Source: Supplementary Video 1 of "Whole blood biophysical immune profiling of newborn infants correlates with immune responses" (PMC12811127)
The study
The authors built a compact microfluidic system for a neonatal intensive care unit. It measures the size and deformability of immune cells in a small drop of whole blood (20 µl loaded, mixed with EDTA) from term infants (cord blood) and preterm infants (arterial blood). Blood runs through a disposable silicone polymer chip primed with pluronic F127 solution.

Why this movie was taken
It is cited, with Video 2, to illustrate how the chip works: an array of specially shaped pillars acts as an "obstacle course" for flowing cells. Single greyscale microscope view, no fluorescent markers; the repeated, regularly spaced solid shapes are the pillars, and the small moving objects are blood cells (the sample contains red and white blood cells). 438 frames, 768 x 768 pixels. No clock, scale bar or labels in the frames. Not stated for this movie: the blood donor, flow rate, frame interval and how it differs from Video 2.

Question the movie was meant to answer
How do blood cells move through the pillar array and interact with the pillars?

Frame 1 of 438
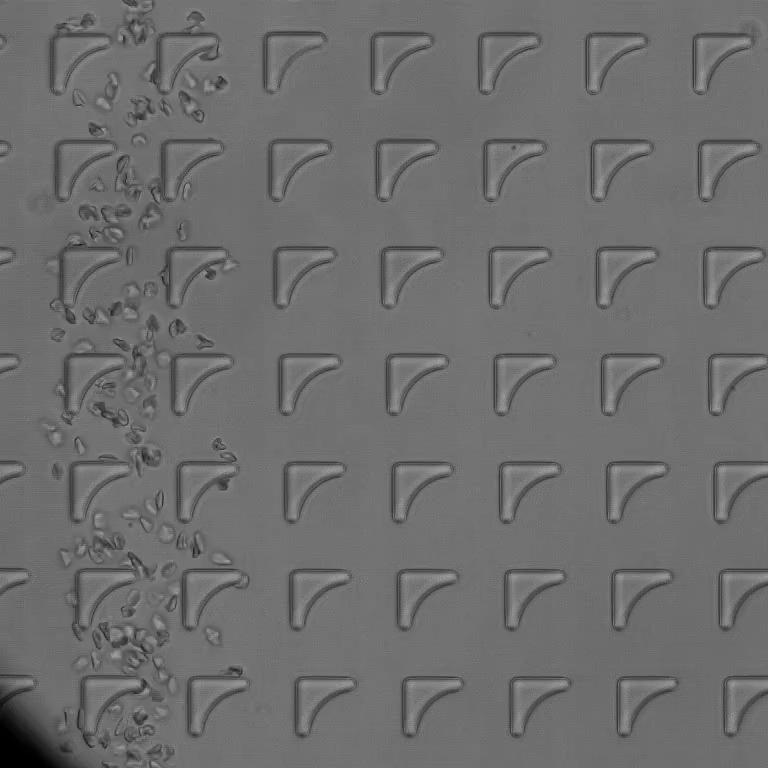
Whole blood is moving through a pillar array that probably sorts cells by deterministic lateral displacement. In such devices, cells smaller than a critical size slip between pillars and follow the average flow, while larger or stiffer cells are bumped sideways at successive pillars. Softness matters because a cell that flattens or turns edge-on behaves as if it were smaller. Each column here steps slightly sideways from row to row, as this mechanism requires, and each pillar has two straight outer edges and a concave inner face. The experiment asks how far each cell is displaced, as a readout of size and deformability.

At this moment the cells occupy a narrow stream about two columns wide, running along the columns, while the neighbouring lanes are nearly cell-free, probably carrying buffer. Most are probably red cells: they are small, lack a visible nucleus, and appear as discs, thin edge-on profiles, folds and triangles, as expected of soft cells tumbling and bending in shear. A few touch pillar tips or sit beside concave faces, although one frame cannot separate passing from sticking. One larger, rounder, darker body within the stream could be a leukocyte or overlapping red cells. Flow direction and sideways displacement cannot yet be judged.

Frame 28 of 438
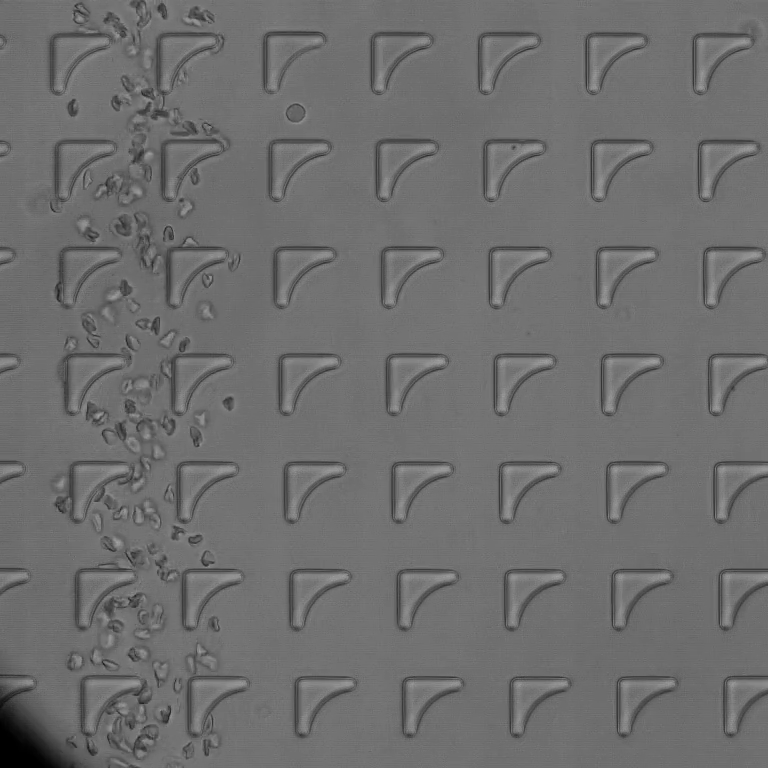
The round cell that has entered from upstream is probably a leukocyte taking the displaced path, running a lane beyond the main blood stream. It reached the flat upstream edge of a pillar, was guided along it and around the tip, then curved back behind the concave face toward the next pillar. It moved fastest rounding the tip, where fluid is squeezed through the gap, and slower between rows. It stayed circular, as expected of a cell that bends less than a red cell, and never stuck. One pillar cannot prove sustained sideways bumping.

This passage shows that flow runs toward the rows whose pillars are stepped sideways, toward the cell-free lanes. The folded, tumbling cells, probably red cells, stay in the same stream without visibly shifting along with the columns, consistent with following the average flow. Most cells beside pillars earlier have been replaced, so those contacts were mostly passing; one thin cell may be lingering against a flat upstream edge, where flow nearly stagnates.

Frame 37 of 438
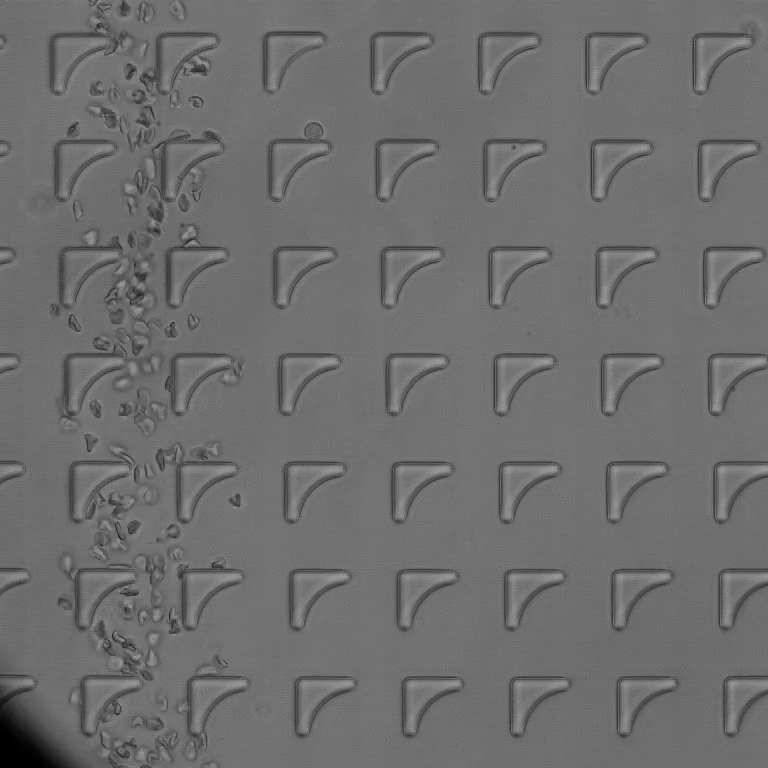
The probable leukocyte is now being turned sideways by the next pillar in the same column, a second consecutive encounter that strengthens the case for bumping. As it neared the flat upstream edge, its downstream motion slowed while its sideways motion picked up, so it is now sliding toward the tip in apparent contact with the edge. Fluid almost stalls against that face and must escape to either side. A cell's radius keeps its centre away from the wall, so a large, rigid cell is probably held in the fluid heading for the tip. It shows no visible flattening.

Several probable red cells lie lengthwise along a neighbouring flat edge, giving them a much thinner profile. Others at the stream's margin also round pillar tips, so one passage does not identify a displaced cell. A pale, peaked cell has stayed on one flat edge throughout, either adhering or trapped in nearly still fluid, and another is slowing just above it.

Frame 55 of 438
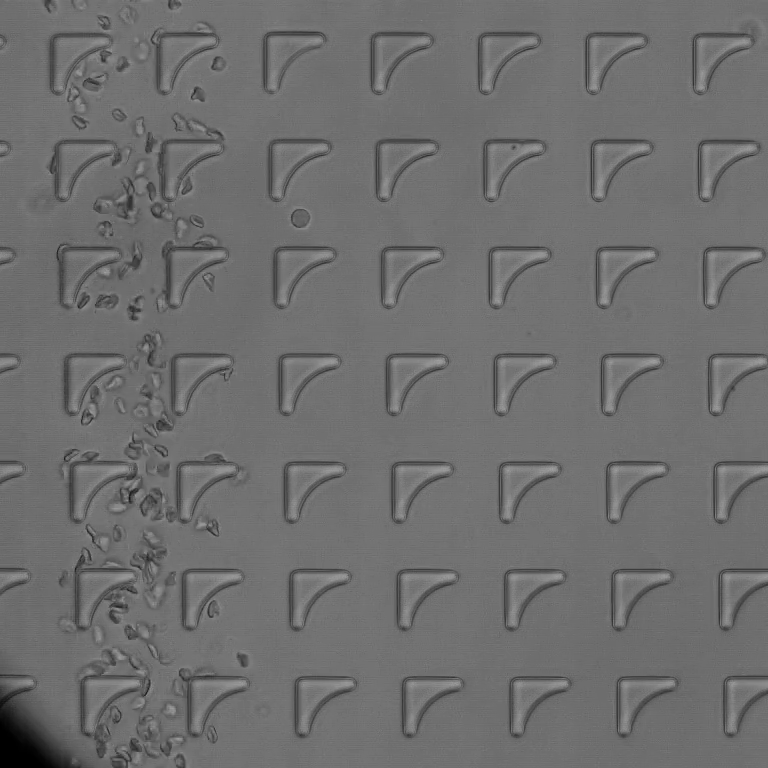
The probable leukocyte has completed its second bump and is nearing a third pillar in the same column, so it is following the array's sideways step row by row instead of dropping into the next lane. It slid to the tip, rounded it quickly, then slowed and curved back behind the concave face, where the flow probably spreads into the wider space. Its outline stayed circular, without visible squeezing or sticking. The backward curve undoes much of each detour, so net displacement must be judged over many rows.

One small, angular cell, probably a red cell, rounded a tip at the stream's margin and reached the next row still on the tip side, so marginal red cells can move along with the columns too. It covered more distance than the leukocyte, probably because it stayed farther from the flat faces. Other thin cells still linger along flat upstream edges, in near-stagnant fluid or weakly adhering, while most red cells keep to the original stream.

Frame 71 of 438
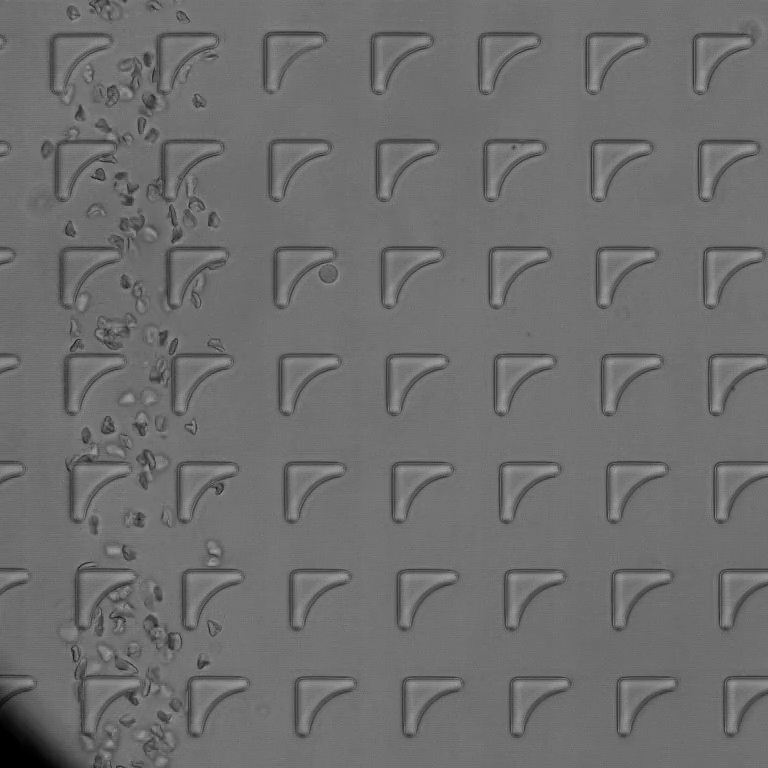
The probable leukocyte has completed a third consecutive bump, so it still follows the array's sideways step. It slid slowly along the flat upstream edge, then roughly tripled its speed around the tip and now sits behind the concave face. It stayed round, so contact and narrowing flow redirected it without visible deformation.

A probable red cell at the stream's margin took a similar route but with a different mechanical response. It lay thin along a flat edge, hooked over the tip as it turned, then emerged compact and folded beside the concave face. Red cells bend easily because they lack a nucleus and have a flexible membrane skeleton. Its release suggests that nearly still fluid, rather than firm adhesion, held at least this lingering cell.

Another marginal, angular cell also rounded a tip and again outpaced the leukocyte. Tip-side passage alone therefore does not distinguish the cell types; sustained displacement over many rows would be the stronger test.

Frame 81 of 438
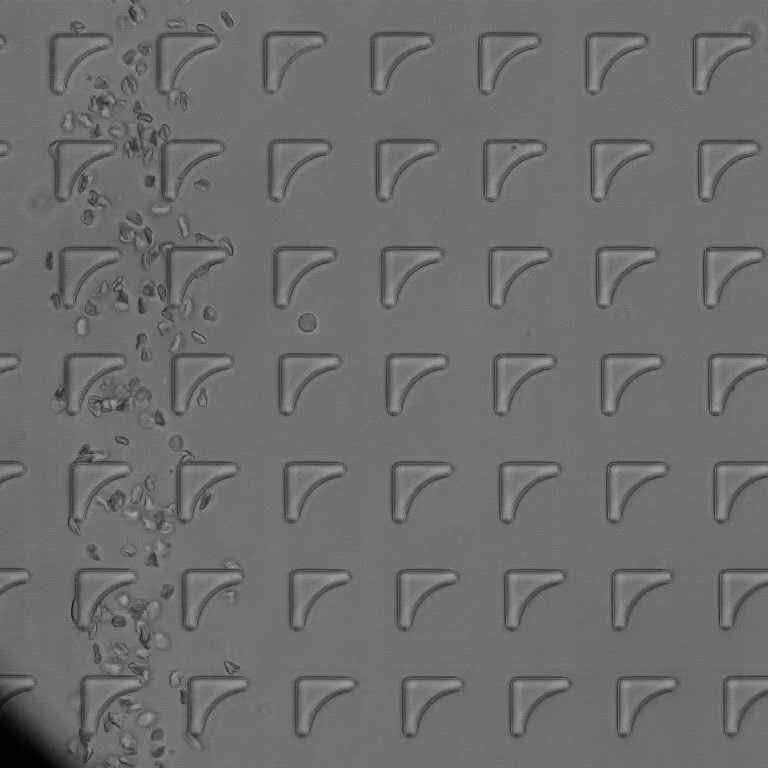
The probable leukocyte is between bumps and being lined up for a fourth. After leaving the concave face, it drifted back beneath the pillar; that sideways drift then stopped, and it now travels almost straight downstream, slowing slightly. It faces roughly the middle of the next flat edge, so fluid dividing there will decide its side. It remains circular and free of other cells.

Red cells, probably, show the alternative route. Along the first pillar column, a cell bunched at the upstream corner slid down the outer upright edge, away from the tip, and in an earlier row another is draped thinly around the same corner. Such thin, flexible cells can probably stay in near-wall fluid that escapes away from the tip, so they skip the bump. At the stream's other margin, angular cells still round tips and curve back, one about twice as fast as the leukocyte. Another barely moves against a concave face, probably in a slow pocket or weakly adhering.

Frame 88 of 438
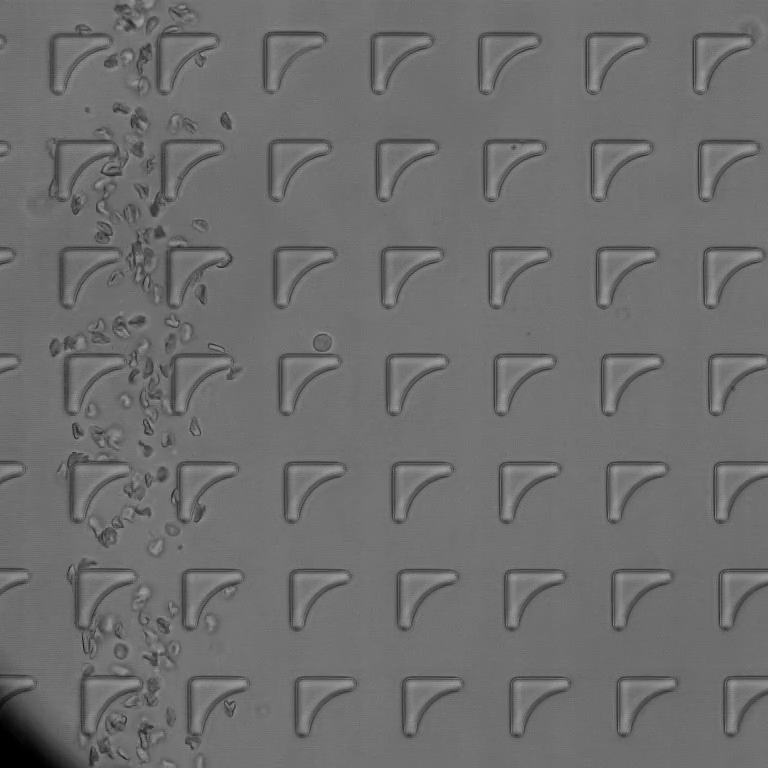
The fluid has now sent the probable leukocyte toward the tip for a fourth time, so its displacement continues. As it closed on the flat upstream edge, its downstream motion fell to roughly half while its sideways motion rose several-fold. It now sits almost against the wall, past the middle of the edge, still circular and not yet round the tip.

The probable red cells show how strongly wall distance sets speed. One compact, angular cell overtook a rod-shaped neighbour and rounded the tip, while the neighbour lay along the flat edge and crept in the slow near-wall fluid. One row upstream, a thin cell hooked around a tip and left folded. A second then flattened along the edge and is now wrapped around the same tip, supporting bending as a repeatable response.

Along the first column, the thin cell draped over the corner has slid down the outer upright edge. This strengthens the case that some flexible cells skip the bump; the cell against the concave face has hardly moved.

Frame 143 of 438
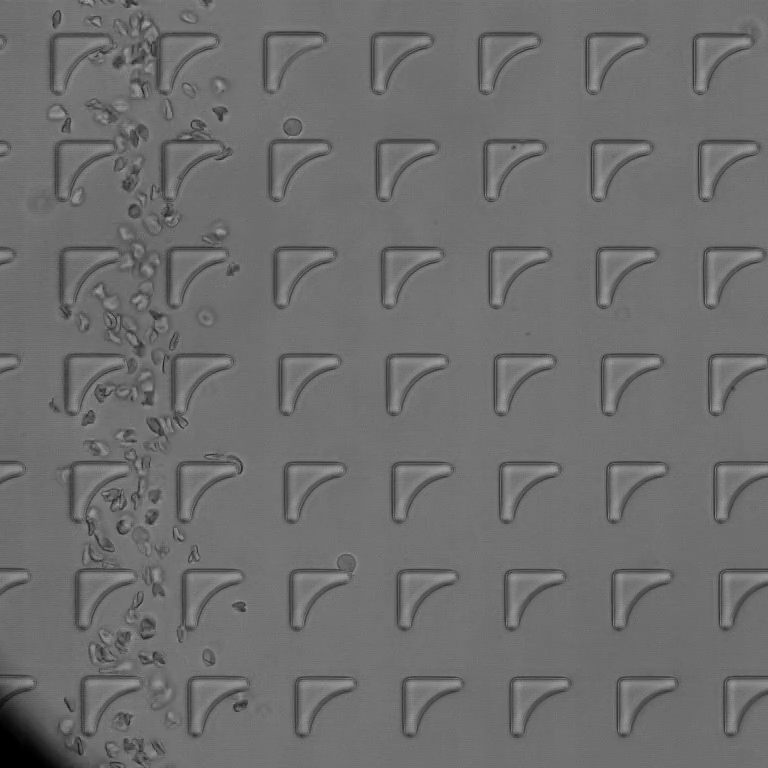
The array is now guiding two probable leukocytes along almost the same displaced path. The first completed its fourth and fifth bumps and is rounding a sixth tip; after each one it curved back to nearly the same position relative to the next pillar. A second round cell entered upstream in the same column, rounded one pillar and is now settling onto its second flat edge. The first still advances about one row every 26 frames, but the second is slower: it took about 32 frames over a stretch that the first crossed in 23. Both stay circular, so the route, though not the pace, probably depends on cell size and stiffness plus flow, not on a chance contact.

The columns step by only about one-twentieth of their spacing per row. Even a cell following the average flow could therefore stay in one lane throughout this view, so the repeated return is stronger evidence for bumping than the lane itself.

Probable red cells still bend: one has hooked into a thin crescent around a tip, with another lying flat behind it. Several corner clusters upstream of first-column pillars have cleared, favouring slow flow over firm adhesion.

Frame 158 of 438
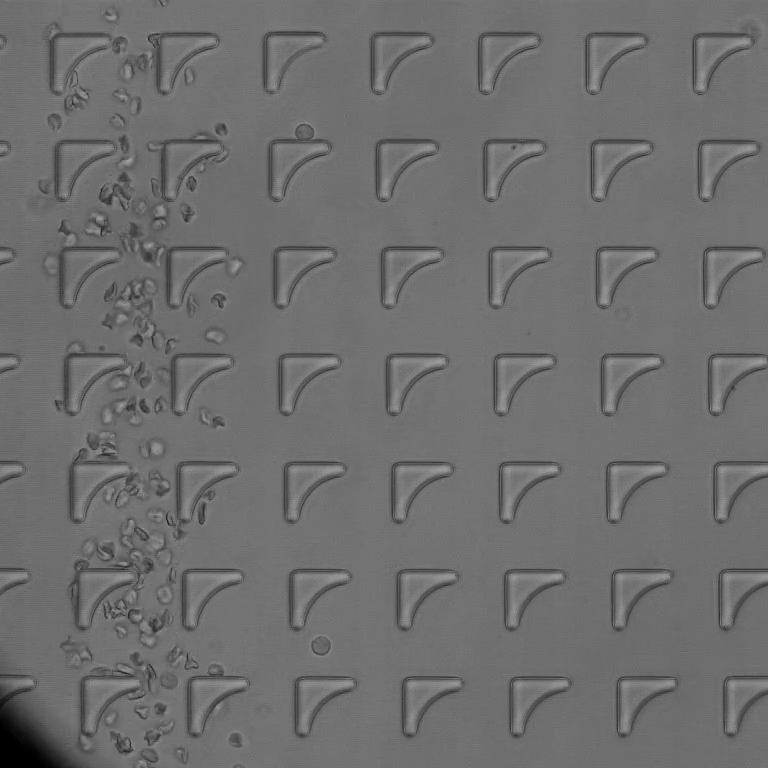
The probable leukocytes keep bumping at very different speeds. The first has completed its sixth bump, still circular, curving back behind the concave face and heading for a seventh pillar. The second took the same 15 frames to creep a short way along a flat upstream edge, in nearly stalled fluid.

Round, smooth bodies of similar size, possibly leukocytes too, also travel inside the red cell stream. At least two passed mid-gap, crossing a row in roughly 6 to 8 frames rather than 27. The bumped cells are probably slow because they stay near walls. The stream cells may not yet have been carried into pillar contact, so roundness alone does not predict the path.

At one tip, two probable red cells unhooked in turn: the crescent-shaped cell folded and left, then the one lying behind it wrapped the same tip. Both now appear as thin profiles drifting slowly beside the concave face, supporting a sheltered slow pocket there. New cells have gathered at first-column corners, so these clusters clear and refill.

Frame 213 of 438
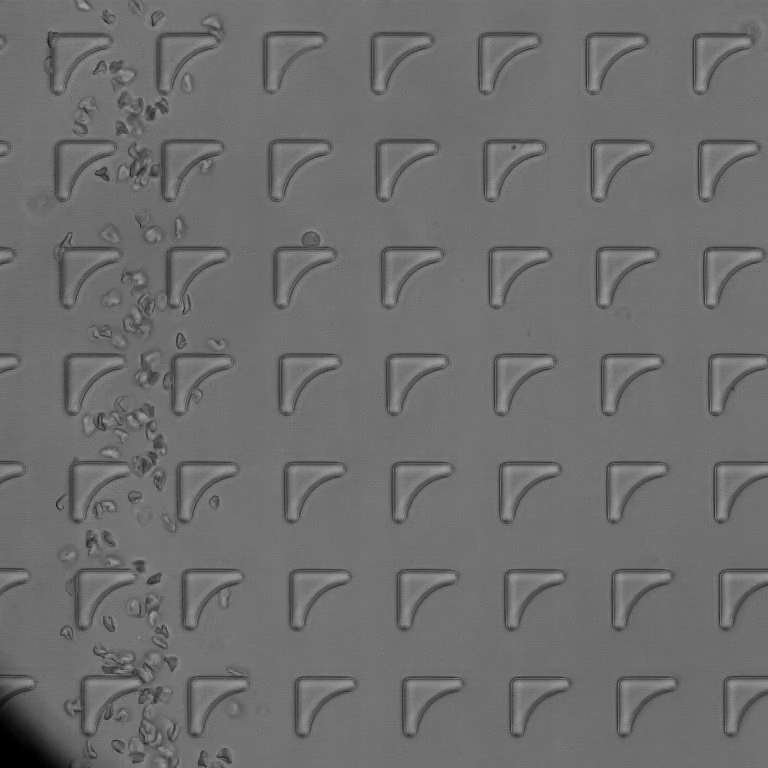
The array has carried the first probable leukocyte through its seventh bump, one at every visible row, and it has left the view downstream, still round. Seven steps add up to a lateral shift of only about a third of the column spacing, so sorting must build up over many more rows.

The second probable leukocyte has rounded its tip, curved back and landed on its third flat edge, almost exactly where it sat on the previous one. That row took it about 55 frames, while the first cell still covered one in about 27. Slower overall flow cannot explain it, because the red cell stream kept its pace between pillars at about one row per 7 to 8 frames. The second cell settled nearer the corner, with its centre only about one cell radius from the wall, then crept along the edge, probably starting closer to where the fluid divides and stalls. The two cells look almost equal in diameter, so a different depth, slight softness or a slightly different starting line could cause this.

Probable red cells again hooked around several first-column tips and were gone about 9 frames later. The stream is now sparser, with fewer corner clusters, so local crowding probably depends on supply.

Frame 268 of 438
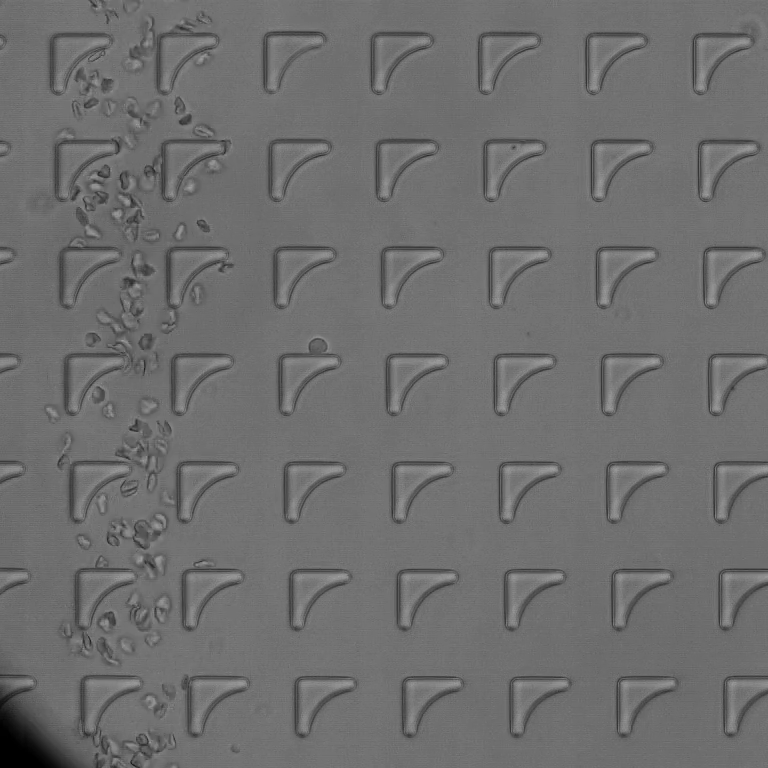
The second probable leukocyte has been bumped again, so its slow path is a repeating cycle and not a single delay. Again it took about 55 frames to advance one row, landing at almost the same point on the next flat edge. It left the previous edge, rounded the tip and curved back onto the new edge in roughly 28 frames, then spent much of the rest creeping along it, still circular. Nearly still fluid probably sets this pause; brief adhesion at each pillar would be less likely to repeat so exactly, but cannot be excluded.

A much smaller body, probably a platelet or fragment, crossed the whole view beside the second column at about one row per 8 frames. It swung out around every tip and back again without pausing, so weaving around tips does not by itself mean being bumped. It moved sideways less than the columns did: over five rows its clearance from the tips shrank steadily to about half. The leukocytes keep theirs, so this small particle is slipping back relative to the pillars, as expected if it follows the flow.

Probable red cells now reach the second-column tips upstream more often. Lower down, one hooked around such a tip and had left within a few frames, again flexible and only briefly held.

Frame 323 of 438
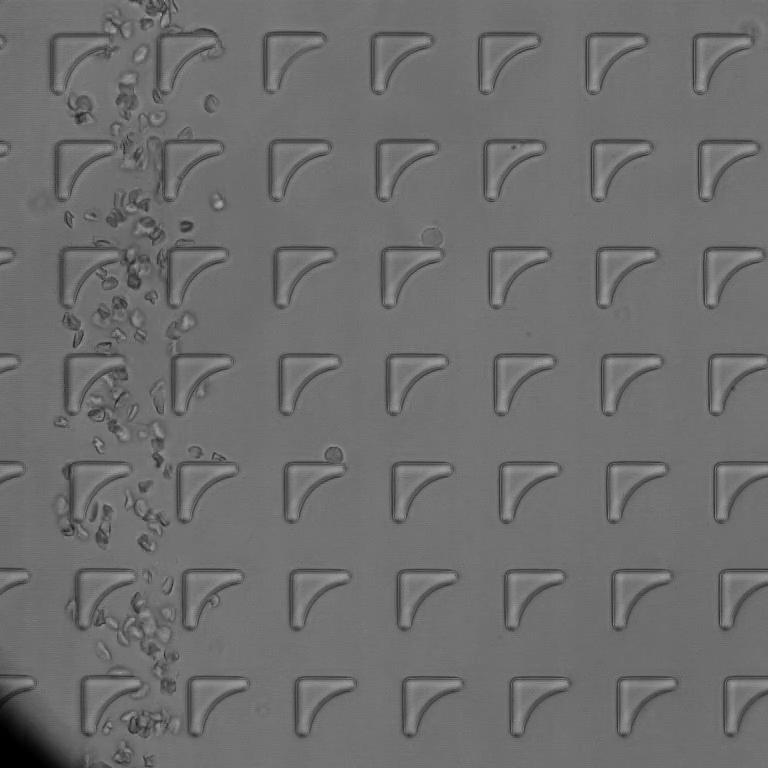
The array is now carrying a third probable leukocyte, paler and slightly larger, one column farther from the blood stream than the other two. It rounded two tips and is nearing a third, covering a row in about 19 frames against roughly 50 for the second cell. It spends little time on flat edges, probably because its larger radius keeps its centre in faster fluid; a different depth could also explain its speed and paleness. Its outer lane would fit more bumped rows upstream, but its entry point is unknown.

The second probable leukocyte rounded its tip within about 9 frames, curved back, then crept along the next edge, still circular. It is already nearer the tip than at the same point of its last cycle, so its pause shortened slightly, which favours slow near-wall flow over firm adhesion.

Probable red cells keep bending: several draped over second-column tips and left, while others slid down first-column outer edges. Flexible cells thus still take both routes, and this stream has not visibly spread into the leukocytes' lanes.

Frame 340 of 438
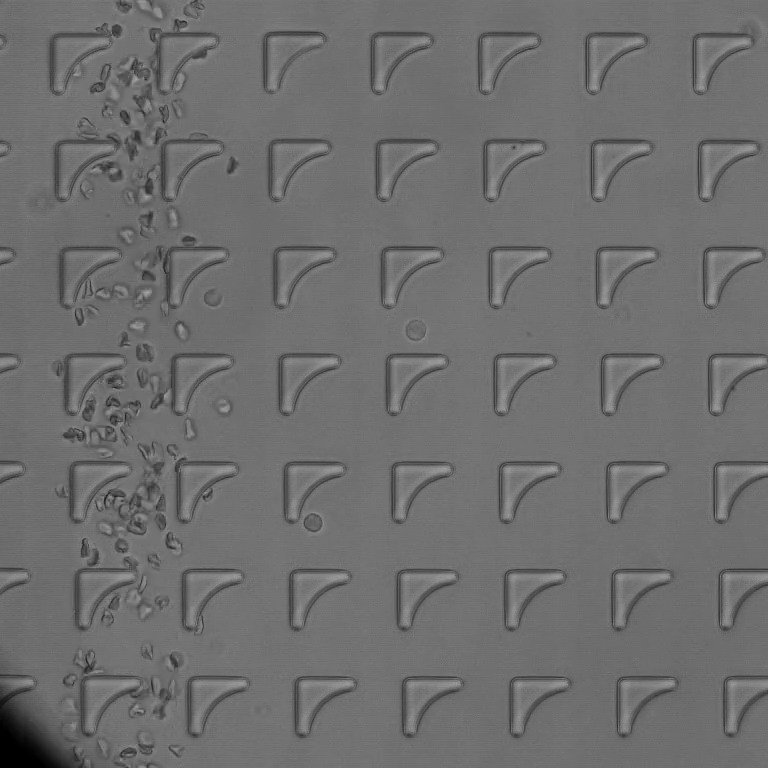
The flow is splitting two flexible cells on one pillar. Both, probably red cells, lay on the same flat second-column edge. The one nearer the tip hooked around it and now sits folded behind the concave face, while its neighbour crept the other way and is now draped over the corner. This strengthens the idea that fluid divides along this edge, so a soft cell's starting point helps decide its side. One row below, a thin cell slid slowly down the concave face, again favouring a slow pocket over firm adhesion.

A fourth body that looks round at this moment rounded two second-column tips at the stream's margin, about 9 frames apart. It appeared as a narrow oval on reaching each tip and as a round outline between them, as a tilting or flexing disc would, so it is more likely a red cell than a leukocyte. A pale, irregular cell moved at a similar pace ahead of it. Both stayed well off the flat edges, so wall distance appears to set speed more than shape does.

The second and third probable leukocytes rounded their tips and curved back, still circular. The third is already approaching its next edge, keeping its faster pace.

